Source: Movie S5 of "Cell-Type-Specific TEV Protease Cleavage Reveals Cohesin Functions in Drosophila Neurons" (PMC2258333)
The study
The authors made flies whose only Rad21, a subunit of the cohesin ring, carries cleavage sites for TEV protease. Expressing the protease in chosen cells cuts Rad21, so they can test what cohesin does there, including in non-dividing cells such as neurons.

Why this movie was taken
It is the control for a larval locomotion test. One third-instar larva (Cha-Gal4/+; Rad21ex3, Rad21/Rad21ex3, UAS-TEV) is filmed on nonnutritive agar. Cha-Gal4 drives TEV protease in cholinergic neurons, but the transgenic Rad21 of this animal has no TEV sites. A companion movie shows a larva with cleavable Rad21. Single greyscale view, no fluorescent marker. Probably filmed with a digital camera on a dissection microscope, as the methods describe for detailed behaviour movies. No clock or scale bar is printed; frame interval and playback speed are not stated for this file. The paper does not identify the bright elongated object at upper right or the small curved mark near the larva.

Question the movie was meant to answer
How does a control larva move on agar, in its path, head movements and direction of travel?

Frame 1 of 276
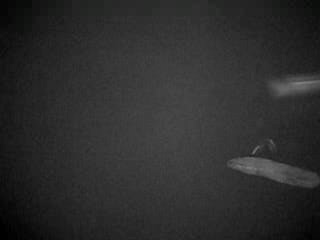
A third-instar larva crawls by passing waves of muscle contraction along its repeated body-wall segments. In wild-type larvae a wave runs from tail to head for each forward stride, and the head sweeps sideways when the animal samples its surroundings or chooses a new heading. Motor circuits in the ventral nerve cord generate these waves. Insect motor neurons are glutamatergic, so the cholinergic neurons targeted by Cha-Gal4 act upstream: they include most sensory neurons, which report touch and segment stretch, and many excitatory interneurons.

In this control, those neurons should make TEV protease, but Rad21 has no site for it to cut, so cohesin should stay intact. The movie therefore asks whether driver and protease alone leave crawling normal, giving the baseline for the companion larva with cleavable Rad21. Agar without food removes feeding as a reason to stop.

The larva now lies almost straight, with its rear end just at the border of the view. It shows no head bend or strong body curl, so its left and right muscles are not in a marked asymmetric contraction. The narrower end, pointing into open agar, is probably the head, and the blunter end the tail. One still cannot show whether it is resting or mid-stride, or how far its segments are shortened; the direction of travel will test that orientation.

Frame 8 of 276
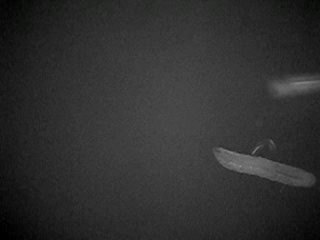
The larva is crawling forward, and its narrow end leads, which supports the earlier guess that this end is the head. The front segments first become broad and blunt, then the head thins to a point and reaches ahead, while the tail follows by a much smaller distance. The body therefore lengthens, as expected when a tail-to-head contraction wave reaches the front and the anterior segments are then extended, probably by pressure of the body fluid as their muscles relax. The wave's earlier passage through the rear is not resolved here. The stationary curved mark beside the animal confirms real movement over the agar.

The reaching head also tilts slightly to one side, so muscle contraction at the front is probably a little stronger on that side. This is a small steering bend during the stride rather than a stop with wide head sweeps. So far, protease expression has not prevented coordinated forward extension, though one partial stride is limited evidence.

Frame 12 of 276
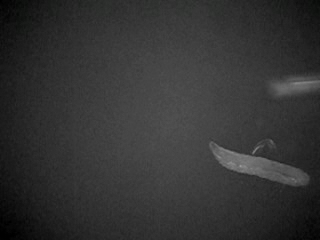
The larva is probably starting a new stride at its rear while its head is still reaching forward. From frame 9 on, the tail advances steadily while bright spots on the flank of the front half stay almost fixed against the agar. The rear segments are therefore shortening toward a planted mid-body, as expected when a contraction wave begins at the tail. In wild-type larvae, tail contraction pushes the gut and body fluid forward, so head and tail advance nearly together before the wave crosses the middle. The simultaneous movement here fits that, although the head's advance could also be the end of the previous stride.

The head narrows further and its sideways tilt becomes a clear bend toward the curved mark. Longitudinal muscles on that side of the front segments are probably contracting more strongly, while the trunk keeps its heading. This is still only a modest bend, so it may be either steering or the start of a sweep.

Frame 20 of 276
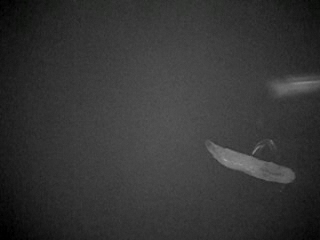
The contraction wave has probably left the tail and is now crossing the trunk. Up to about frame 16 the tail keeps advancing while the head hardly moves, so the larva shortens by roughly a seventh of its length. The tail then stays planted and the head starts to creep forward, so the body begins to lengthen again.

Inside the rear, a dark streak, perhaps gut or another internal organ, fades as the tail is drawn in and returns by frames 19–20, while the brighter, compact region now lies further forward. This fits rear segments shortening and then re-extending as the wave moves toward the head. Behind the wave, relaxed segments probably anchor the animal while those ahead are pushed on.

The head's pause weakens the earlier idea that head and tail moved together as one piston; that head advance was more likely the previous stride finishing. The bend persists without becoming a sweep, which favours steering. Rear-to-front coordination still looks intact in this control.

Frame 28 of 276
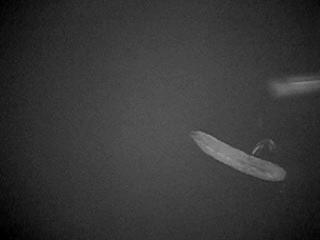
The larva completes the stride as the contraction wave reaches its front end, and the tail is already starting the next one. Up to about frame 24 the head barely advances, but its pointed tip fills out and becomes blunt, as expected if the front segments shorten and body fluid is pushed into them. The head then thins and reaches ahead, probably as those muscles relax under fluid pressure. The lengthening I reported by frame 20 was therefore slight; most of it comes now.

From about frame 25 the tail moves up while the head is still extending, the same overlap seen near frame 9. Tail advances thus begin roughly 16 frames apart, an early sign that the cord circuits are producing a repeating rhythm with protease present.

The front trunk now lies along the direction of the earlier head bend, giving the body a gentle curve. The head has steered the animal without stopping for a wide sweep, probably through mildly stronger contraction on the inner side.

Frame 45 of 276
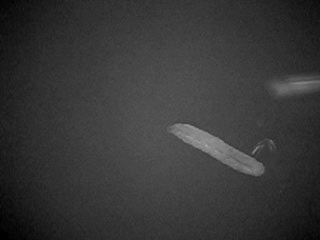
The larva makes another complete forward stride, and for the first time the wave can be followed through the middle of the trunk. The tail is drawn in quickly until about frame 34 while the head gains much less ground. Both ends then stay almost still through frame 39 as the mid-trunk widens and its flank creases, so longitudinal muscles are probably contracting there and folding the cuticle. Behind it, the rear's dark streak has faded and returned as before, fitting re-extension. The front becomes blunt by frame 42, then thins and reaches out by frame 45.

The tail begins creeping forward again around frames 42–45, which supports the rhythm of roughly 16 frames. Each stride carries the tail about a quarter of a body length.

The trunk has straightened along the new heading, so the earlier bend was steering. The head tip now tilts slightly the opposite way, without a sweep. Wave order and rhythm still look intact in this control.

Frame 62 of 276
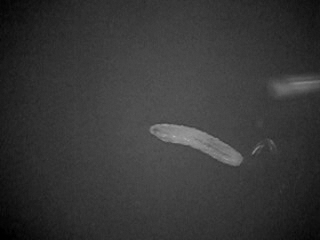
The larva completes another forward stride while turning its path again. Its head tip hooks toward the flank with the row of bright spots by frame 48, probably because longitudinal muscles on that side of the front segments contract more strongly. The front trunk then lines up with this new heading while the rear keeps the old one, leaving a gentle curve without a stop or wide sweep. This second turn opposes the first.

The tail is pulled in quickly from frames 48–53, shortening the animal by about a seventh, then stays planted through frame 59. Meanwhile the dark streak vanishes, reappears at the rear and extends toward mid-trunk, supporting segment re-extension behind a head-bound wave. The head reaches ahead mainly by frame 62, as the tail moves again.

The tail's pulls end near frames 16, 34 and 53, so the rhythm is closer to 18–19 frames than the 16 I estimated. The cord circuits therefore still combine regular waves with steering despite the driver and protease.

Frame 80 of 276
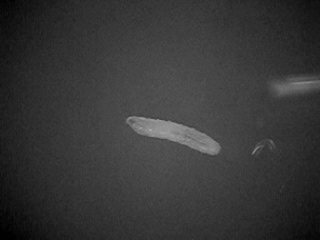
The larva makes its next full forward stride on the same beat. The tail is pulled up mainly from frames 65–71, while the head gains only about a third as much ground, so the body shortens by roughly an eighth. Both ends then nearly hold still as the wave probably crosses the trunk: the middle bulges around frame 74, and the rear's dark streak, lost by frame 71, reappears and spreads forward by frame 77, fitting re-extension behind the wave. The head turns from pointed to blunt, then reaches out by frame 80 as the tail creeps up again.

The tail pull ends near frame 71, which supports a rhythm of about 18 frames. Such even timing suggests that the cord circuits, and the cholinergic input they need, still work with protease present.

The larva does not sharpen its second turn. Its head tip tilts slightly away from the bright-spotted flank during the stride, and the trunk keeps a gentle curve, so this remains steering without a stop or sweep.

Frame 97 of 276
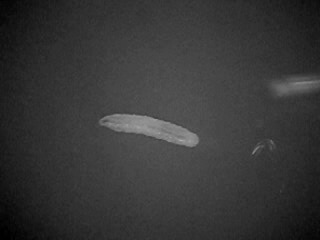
The larva keeps the beat and makes another forward stride while its rear swings onto the heading set by the second turn. The head finishes its previous reach by frame 83, just before the tail is pulled in fast. That pull ends near frame 89, again about 18 frames after the last, and shortens the body by roughly a tenth.

Both ends then almost hold still through frame 94 as the wave crosses the trunk. By frames 89–91 the front half is swollen and a step marks mid-trunk, probably the boundary between shortened segments and the relaxing ones behind, where the dark streak is returning. The head becomes blunt at frame 94 and reaches out sharply by frame 97.

The trunk's brief kink straightens as the wave passes, so it is probably part of the stride rather than a new turn. The head tip tilts slightly toward the bright-spotted flank again, continuing gentle steering without a stop or sweep.

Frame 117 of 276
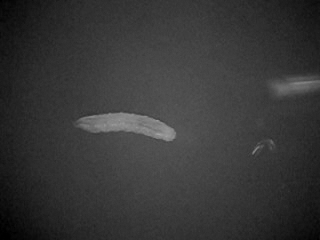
The larva takes another forward stride while turning further toward the bright-spotted flank. Its tail is pulled in mainly between frames 100 and 107, shortening the body by about an eighth, and then stays planted. The dark streak disappears during the pull, returns in the rear by frame 110 and extends forward as the front becomes blunt at frame 114. The head then lengthens sharply by frame 117, fitting release of the front segments as the wave arrives.

The front trunk swings toward the spotted flank while the rear still follows the old heading. The mid-trunk kink at frame 110 eases, but a gentle curve remains, so longitudinal muscles on the inner side are probably slightly more active during the waves.

The pull again ends about 18 frames after the last. In other larval studies, silencing body-wall sensory feedback neurons slows such waves about fourfold without stopping them (PMC3247229). A regular beat therefore shows that the cord rhythm runs, but not that feedback is normal: without a known frame interval, a slowed rhythm could not be recognised here.

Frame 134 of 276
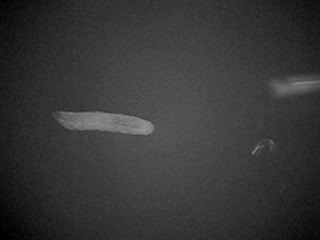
The larva completes another forward stride and straightens out of its last turn. The tail is drawn in until frame 125, shortening the body by about an eighth, then stays planted through frame 131. The dark streak fades during the pull, returns at the rear by frame 128 and spreads forward as the front becomes blunt, again consistent with re-extension behind a head-bound wave. Most of the head's gain comes in one quick reach between frames 131 and 134, while the tail starts to creep again.

The bend travels with the stride: a kink at mid-trunk in frame 125 eases as the rear swings into line with the front. The rear is probably pulled along the heading the front has set, without needing its own steering command. The reaching head now tilts away from the bright-spotted flank, probably through stronger contraction on the opposite side of the front segments. This may begin a counter-turn, but it is not yet a sweep.

Seven tail pulls have now ended about 18 frames apart, so steering changes have not visibly disturbed the rhythm in this control.

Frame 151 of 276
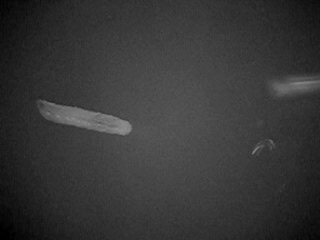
The larva completes another forward stride and carries out the counter-turn that its head tilt suggested. Front muscles on the side away from the bright spots probably contract more strongly: the head keeps pointing that way, and by frame 143 the trunk is a shallow S. By frames 148-151 the body is nearly straight along the new heading, without a stop or wide sweep. Straightening occurs after the tail is planted, so the passing wave probably realigns the middle with the front.

The tail pull ends near frame 143, again 18 frames after the last, and shortens the animal by about an eighth. The dark streak disappears, returns in the rear by frame 145 and spreads forward, while the head holds still, becomes blunt at frame 148 and then reaches out quickly. A dark mark inside the front tip, probably the hardened mouthparts, further supports calling this end the head. The control thus reverses its turn while keeping wave order and rhythm.

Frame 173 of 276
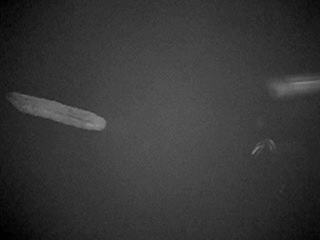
The larva completes its ninth forward stride and keeps nearly to the heading set by its counter-turn. The head finishes its reach by frame 158. The tail is then drawn in fast by frame 162, shortening the body by about an eighth, and stays planted through frame 169. At frame 166 the broad region lies at mid-trunk behind a still-narrow front, and by frame 169 the front is swollen and blunt, so the contraction has probably moved between them. The rear's dark streak returns over the same frames, fitting re-extension behind the wave, and the head reaches out by frame 173.

The head tip tilts briefly toward the bright-spotted flank at frames 158–166, but no turn follows, so small head tilts do not always change the path. In other larval studies, both crawling waves and turns continue when the brain is silenced; the cord's thoracic segments start the asymmetric activity of a turn, while thoracic and abdominal segments together drive the crawl (PMC4446794). Rhythm and steering can thus vary separately within the cord itself, which may apply here. The beat remains about 18–19 frames, and each stride still gains roughly a quarter of a body length.

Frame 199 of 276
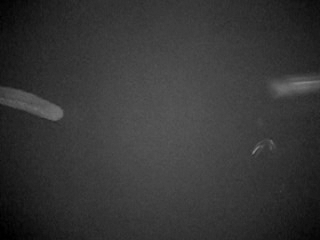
The larva makes a tenth forward stride, and its head crosses out of the field at the end of it. The tail is drawn in by frame 182 while the head gains little ground, shortening the body by about an eighth. The head tip reaches the border of the view by about frame 178, and the blunt, swollen front has crossed it by frame 188. The tail stays almost planted through frame 190, and the rear's dark streak, lost in the pull, returns over frames 184–190, which again fits re-extension behind a head-bound wave. An eleventh pull follows by frame 199, and the streak fades again.

The two pulls end roughly 18 frames apart and each carries the tail about a quarter of a body length, so the cord's rhythm and stride size hold.

The visible front trunk lies at a slightly flatter angle than the rear by frame 199, bending toward the bright-spotted flank. This may begin another gentle turn led by stronger contraction on that side, but a similar mid-trunk kink has appeared at the end of earlier tail pulls, so it may be only part of the stride. With the head hidden, a sweep after about frame 188 cannot be excluded.

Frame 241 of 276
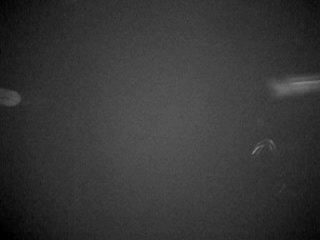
The larva makes its twelfth and thirteenth tail pulls as it leaves the field. The tail stays nearly planted through about frame 208, is drawn in to about frame 218, hardly moves until about frame 229, then is drawn in again to about frame 237 and rests through frame 241. Both pulls carry the tail about a fifth to a quarter of a body length and end about 18–19 frames apart, so the cord's rhythm continues. The surface pattern is little use for following the wave here, because many frames repeat and the picture is patched from older content between about frames 217 and 240; the fading of the dark streak over those frames cannot be trusted. It is seen clearly while the tail is planted at frames 206–209 and again in the refreshed view at frame 241, both times behind a completed pull, as expected if rear segments have re-extended.

By frame 241 the last visible part of the rear lies at a flatter angle than before the pulls. That favours a gentle turn toward the bright-spotted flank, with the rear following the front, although only a short length of body remains to judge it. The hidden head may still have swept, but the steady tail advances argue against a long stop or reversal.

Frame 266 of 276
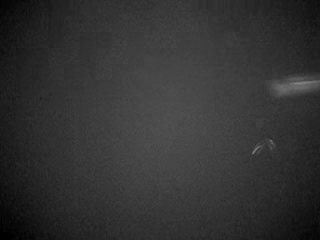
The larva begins its fourteenth tail pull and crawls out of view. Its tail creeps forward until frame 245, moves faster by frame 249 and is gone by frame 253. The dark streak, still visible at frame 245, is not seen at frame 249, but so little of the rear is left in view, and the picture is refreshed so unevenly, that this cannot show whether those segments are shortening. The 18–19 frame rhythm would end the fourteenth pull near frame 255, so the exit fits the beat, although that end cannot be seen.

The animal does not return by frame 266, and the empty agar says nothing about its later behaviour. While in view, this control kept crawling forward, steering by gentle bends, with no visible reversal or long stop and no wide head sweep while its head could be seen. Cholinergic sensory and interneuron function therefore appears sufficient for rhythmic, coordinated crawling with the driver and protease transgenes present. This is one larva, and cohesin itself is not visible, so the companion movie must test the effect of cleavage.

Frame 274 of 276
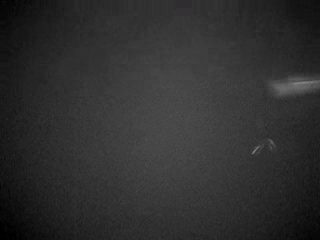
The larva stays out of view through frame 274, so the system shows no new behaviour. It has now been gone since frame 253, slightly longer than one 18–19 frame stride. An immediate, sustained reversal at its usual pace would probably have brought the tail back into view, so the absence weakly favours continued travel away. A pause or head sweep just outside the field would look the same, however.

The control's answer therefore rests on the roughly thirteen strides before the exit: tail pulls on an even beat, head-led gentle turns to both sides, and no visible reversal or long stop. That is the baseline for the companion larva. If that larva crawls abnormally under matched conditions, loss of cohesin in cholinergic neurons would be a likelier cause than the driver or protease alone. This movie does not show protease activity or Rad21 directly.

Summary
The larva crawls when cord circuits, using cholinergic sensory and interneuron input, send waves of muscle contraction from tail to head. No neuron is visible here; wave passage is inferred from body shape. In each stride the tail is pulled in and planted, the trunk bulges, and the front becomes blunt before the head reaches out. The rear's dark streak disappears and returns, fitting shortening and re-extension.

Tail pulls end near frames 16, 34, 53, 71, 89, 107, 125, 143, 162, 181, 199, 218 and 237, about 18–19 frames apart, each gaining roughly a quarter of a body length. The head leads gentle turns: one way by frame 28, the opposite way over frames 48–117, and back by frame 151. The animal keeps nearly to that heading to frame 173, and may curve again between frames 199 and 241. Its head crosses out of view over about frames 178–188 and its tail by frame 253. TEV protease should be present, but Rad21 lacks its cleavage site, so cohesin should be intact.

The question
This control larva crawls forward persistently, along a gently winding path, in regular strides; through frame 173 its trunk heading varies by only about 20°. Its head makes small tilts and steering bends to both sides, up to about 30° from the front trunk, with no wide sweep while visible and no visible reversal or long stop. Frames 1–173 answer the question clearly for this animal: frames 28, 97 and 173 show steady forward travel and changing heading. From about frame 188 only trunk and tail movement can be judged, from about frame 217 repeated and patched frames leave little beyond tail position, and after frame 253 nothing can be judged.

As a control, the movie answers only partly: driver and protease transgenes are compatible with coordinated crawling, but one larva shows no variability, and absolute speed, protease activity and cohesin are not measured. A regular rhythm alone does not prove normal sensory feedback, because silencing it in other larvae slows the waves without stopping them (PMC3247229). The effect of cleavage needs the companion movie, whose larva is curled into a tight bend in many sampled frames, a posture never seen here.

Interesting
First, stride timing stays even while heading changes (frames 16–162). Steering and rhythm may be controlled separately. In other work both persist with the brain silenced, and turns start from asymmetric activity in thoracic segments of the cord (PMC4446794), so the split may lie within the cord. That work concerns pause turns; whether these smaller bends, made without a pause, use the same circuit is unknown. I am confident of the timing, unsure of the circuit. Silencing thoracic interneurons during crawling, with calcium imaging of motor neurons, would test it.

Second, bends start at the front and the rear adopts the heading later (frames 110–134 and 143–151). After head sweeps in other larvae, successive waves likewise bring the rear segments round into line with the head (PMC3156121). Here the rear may be passively pulled into line, or the asymmetry may pass back along the body with active contraction. The sequence is clear, the mechanism open. Imaging left and right muscle calcium in each segment would distinguish these.

Third, the dark streak disappears with each tail pull and returns while the tail is planted, at least through frame 209. It may report gut displacement, which could help drive the head forward, or simply body-wall folding. I am confident it repeats, but not of its identity. Dyed food or a gut-GFP reporter, filmed with cuticle landmarks, would test this.

